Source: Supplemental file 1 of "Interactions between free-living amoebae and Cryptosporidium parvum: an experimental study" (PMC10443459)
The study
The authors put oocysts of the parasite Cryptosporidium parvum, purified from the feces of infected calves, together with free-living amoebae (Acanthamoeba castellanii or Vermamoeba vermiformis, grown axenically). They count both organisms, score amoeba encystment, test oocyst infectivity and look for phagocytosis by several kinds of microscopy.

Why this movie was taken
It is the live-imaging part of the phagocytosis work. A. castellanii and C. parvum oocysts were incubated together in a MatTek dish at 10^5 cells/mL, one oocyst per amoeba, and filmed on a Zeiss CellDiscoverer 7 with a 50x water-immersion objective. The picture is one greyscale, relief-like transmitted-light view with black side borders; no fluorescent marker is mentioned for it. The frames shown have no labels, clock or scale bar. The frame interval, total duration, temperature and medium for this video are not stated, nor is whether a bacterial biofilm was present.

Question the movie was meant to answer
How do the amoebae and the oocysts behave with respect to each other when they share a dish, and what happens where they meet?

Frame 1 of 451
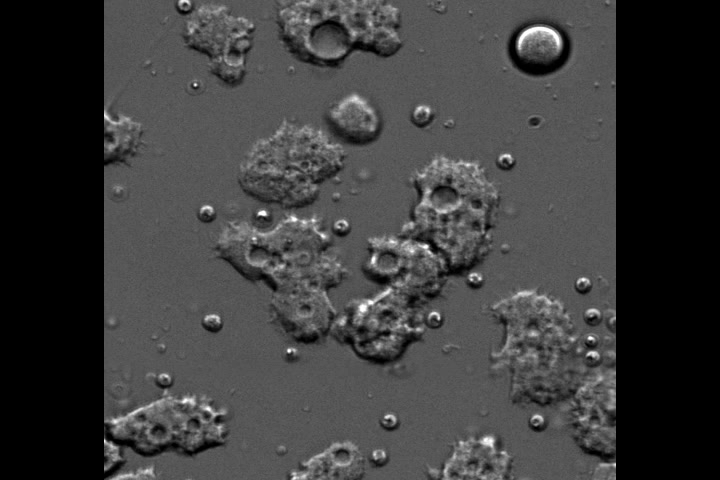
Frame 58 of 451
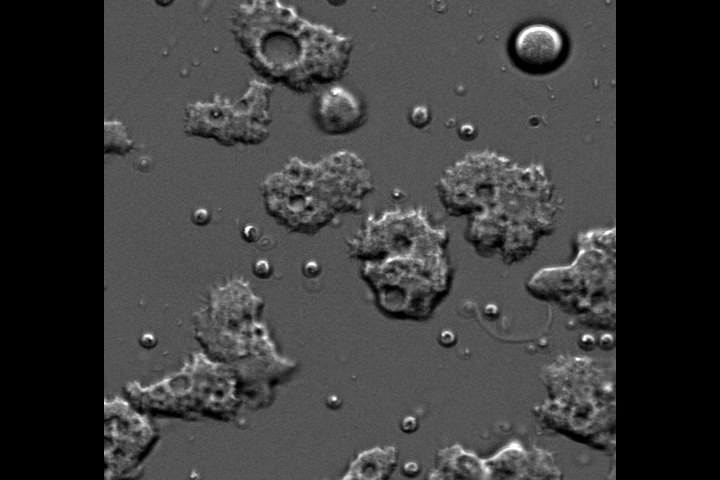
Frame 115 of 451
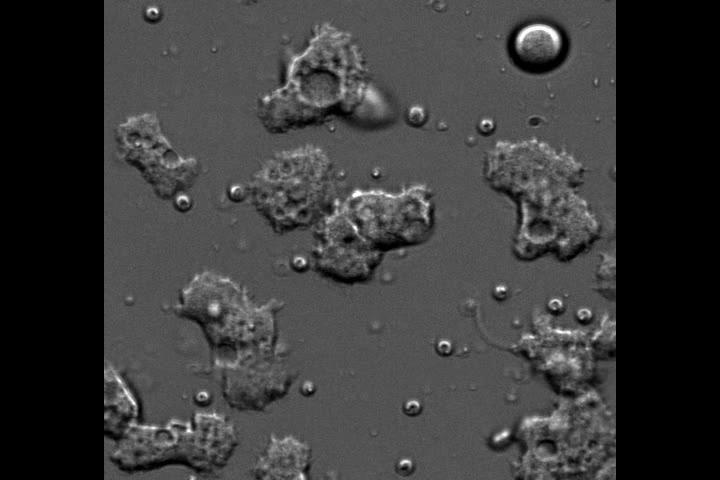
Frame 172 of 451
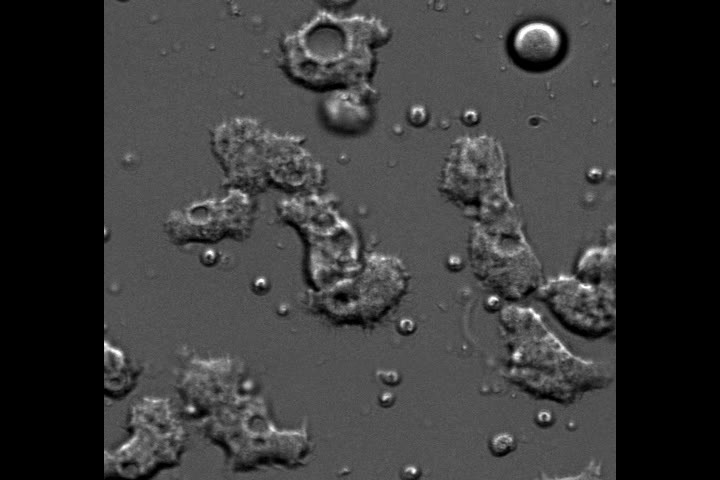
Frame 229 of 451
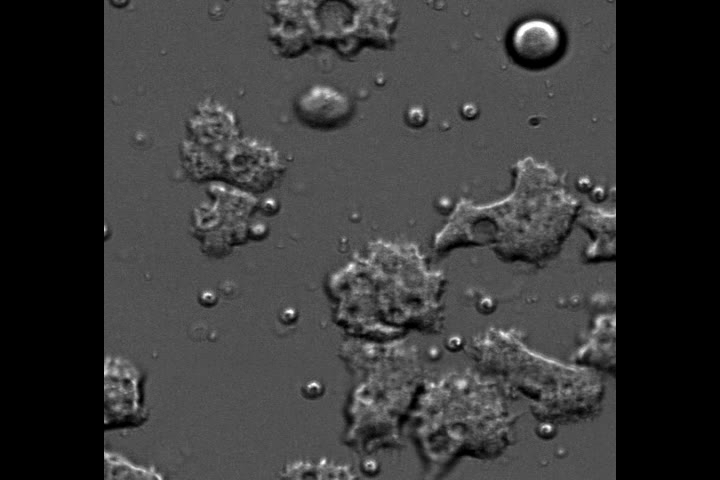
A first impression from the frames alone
An oocyst shifts with an amoeba's spiky tip without reaching its main body. Seen: the oocyst moves left over frames 1-52, right again around frames 103-129, and left over frames 142-193. It stays just off the cell body and its moves largely parallel the nearby amoeba tip. The reference oocyst barely changes place until an amoeba covers it around frame 309. Inference: thin acanthopodia, too faint to resolve, probably push or pull oocysts at a distance. The still neighbour argues against bulk flow or stage drift. This would be handling without body contact or uptake.

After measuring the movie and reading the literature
Loose oocyst drifts and bumps against an amoeba
A parasite oocyst beside a crawling amoeba moves about, but it abuts the amoeba in 8 of 38 exposures, other loose oocysts wander far from amoebae too, and the still comparison oocyst behaves as if stuck, so the film does not show handling at a distance.

What cannot be tested comes first: the paper has one movie, no frame interval, no dish without amoebae and no membrane label. So what moves the oocyst is untested, and the result concerns one oocyst.

The oocyst does move. The file holds 80 distinct exposures, and across frames 1-193 it goes left, right and left again while climbing about 45 pixels, nearly three oocyst widths. A fixed mark stays within 0.3 pixel, so this is not stage drift.

It is not, however, always just off the cell. With a mask that does not bridge gaps, it abuts the spiky margin in 8 of 38 exposures, lies within 5 pixels in another 8, and is more than 20 pixels away in 8. Nor does it simply follow the tip: sideways positions run opposite in the first leg (r=-0.69) and steps agree only later (r=0.50).

The control also fails. The still neighbour's mean-square displacement is nearly flat, as for a particle stuck to glass, so it cannot show how a free oocyst behaves. Other oocysts more than 25 pixels from any amoeba step a median of 3.7 pixels (95 steps, 12 tracks). Bulk flow remains unlikely, since pairs share almost no motion (mean r 0.05).

Some measurements favour the amoeba as a driver. The target is livelier than those far oocysts (5.3 pixels, p=0.018) and nearly stops after the cell leaves (median 1.3 pixels, 18 steps). Over all 55 steps, movement falls with gap (rho -0.60), though within frames 1-193 the trend is weak (rho -0.27, p=0.11). Steps across a 1-5 pixel gap are as large as in contact, and at frame 139 one spike points at the oocyst. Against pushing, cell advance does not predict outward steps (p=0.15). Settling onto the glass would also explain the late quiet.

My best inference, at about 65%, is a loose oocyst that wanders and is bumped or briefly held by an ordinary cell margin. Handling by thin acanthopodia across a small gap remains possible, at about 22%, but is not shown.

The paper reports tropism and release and suggests traction on oocysts; Figure 4 shows oocysts along amoeba edges, and Figures 5 and 6 show no movement. Dictyostelium is known to carry particles by contact, in 24 of 44 collisions. What is left as new is only the pairing of organisms.

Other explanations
1. Thin acanthopodia push or pull it without body contact (about 22%). For: steps with a visible gap of 1-5 px (8 steps, median 6.9 px) and 5-10 px (7, median 5.6) are as large as in contact (13, median 5.7); motion stops after the cell leaves; one spike points at the oocyst at f139 and nearly reaches it. Against: contact occurs in 8 of 38; only 1 clear spike seen; cell advance does not predict outward steps (rho 0.24, p=0.15).
2. Local flow from the moving cell (about 8%). For: excess steps near cells (other oocysts: 8.1 px within 8 px, 15 steps, vs 3.7 far, p=0.023). Against: the stuck reference cannot test it; pairs share little motion.
3. Drift, focus or splice artefact (<2%). Against: fixed mark is still.
4. Debris tether: small particles lie beside the oocyst at f80-116 and f169-193, no clear strand; low, untested.

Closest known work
PMC6364505 (opened in passages), nearest: Dictyostelium cells collide with microparticles and carry them by nonspecific adhesion in 24 of 44 contacts (55%); cells may lose them. Same: crawling amoebae move passive particles by contact without needing uptake. Differs: other genus, 10-15 um beads that stay still unless touched, sustained towing. Left as new: only the Acanthamoeba-oocyst pairing, in 1 oocyst, cause untested.
PMC3791455 (opened in passages): macrophage filopodia hook bacteria before a lamellipodium lifts them. Same: thin protrusions touch first. Differs: filopodia resolved, ends in uptake.
PMC4173000 (opened in passages): describes Acanthamoeba griffini acanthopodia; no particle handling in passages read.
PMC10443459 (source, opened): suggests amoebae exert traction on oocysts.

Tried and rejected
Went against my reading: the target falls quiet after the cell leaves (median 1.3 px; p=0.004 versus other far oocysts); step falls with gap over all 55 steps (rho -0.60); steps across small gaps are as large as in contact.
Null or weak: within-track correlation of step with gap, median 0.07 over 19 tracks; near exceeded far in only 3 of 5 tracks having both; advance/retreat push test, target +2.0 px (n=15) vs -0.1 (n=13), p=0.15; all tracks rho 0.15, p=0.08. Steps are not independent, so p values are optimistic.
Discarded: masks with false oocysts inside cells; a whole-pixel step table; gap masks that bridged small gaps, replaced; a first far/near comparison that included target steps, redone without target and reference. In a check gaps after f199 are capped near 31 px by the reference oocyst, which does not alter the over-20 class. One script failed and was rewritten. Searches found no account of acanthopodia moving particles at a distance; coverage is limited to open papers' titles and abstracts.

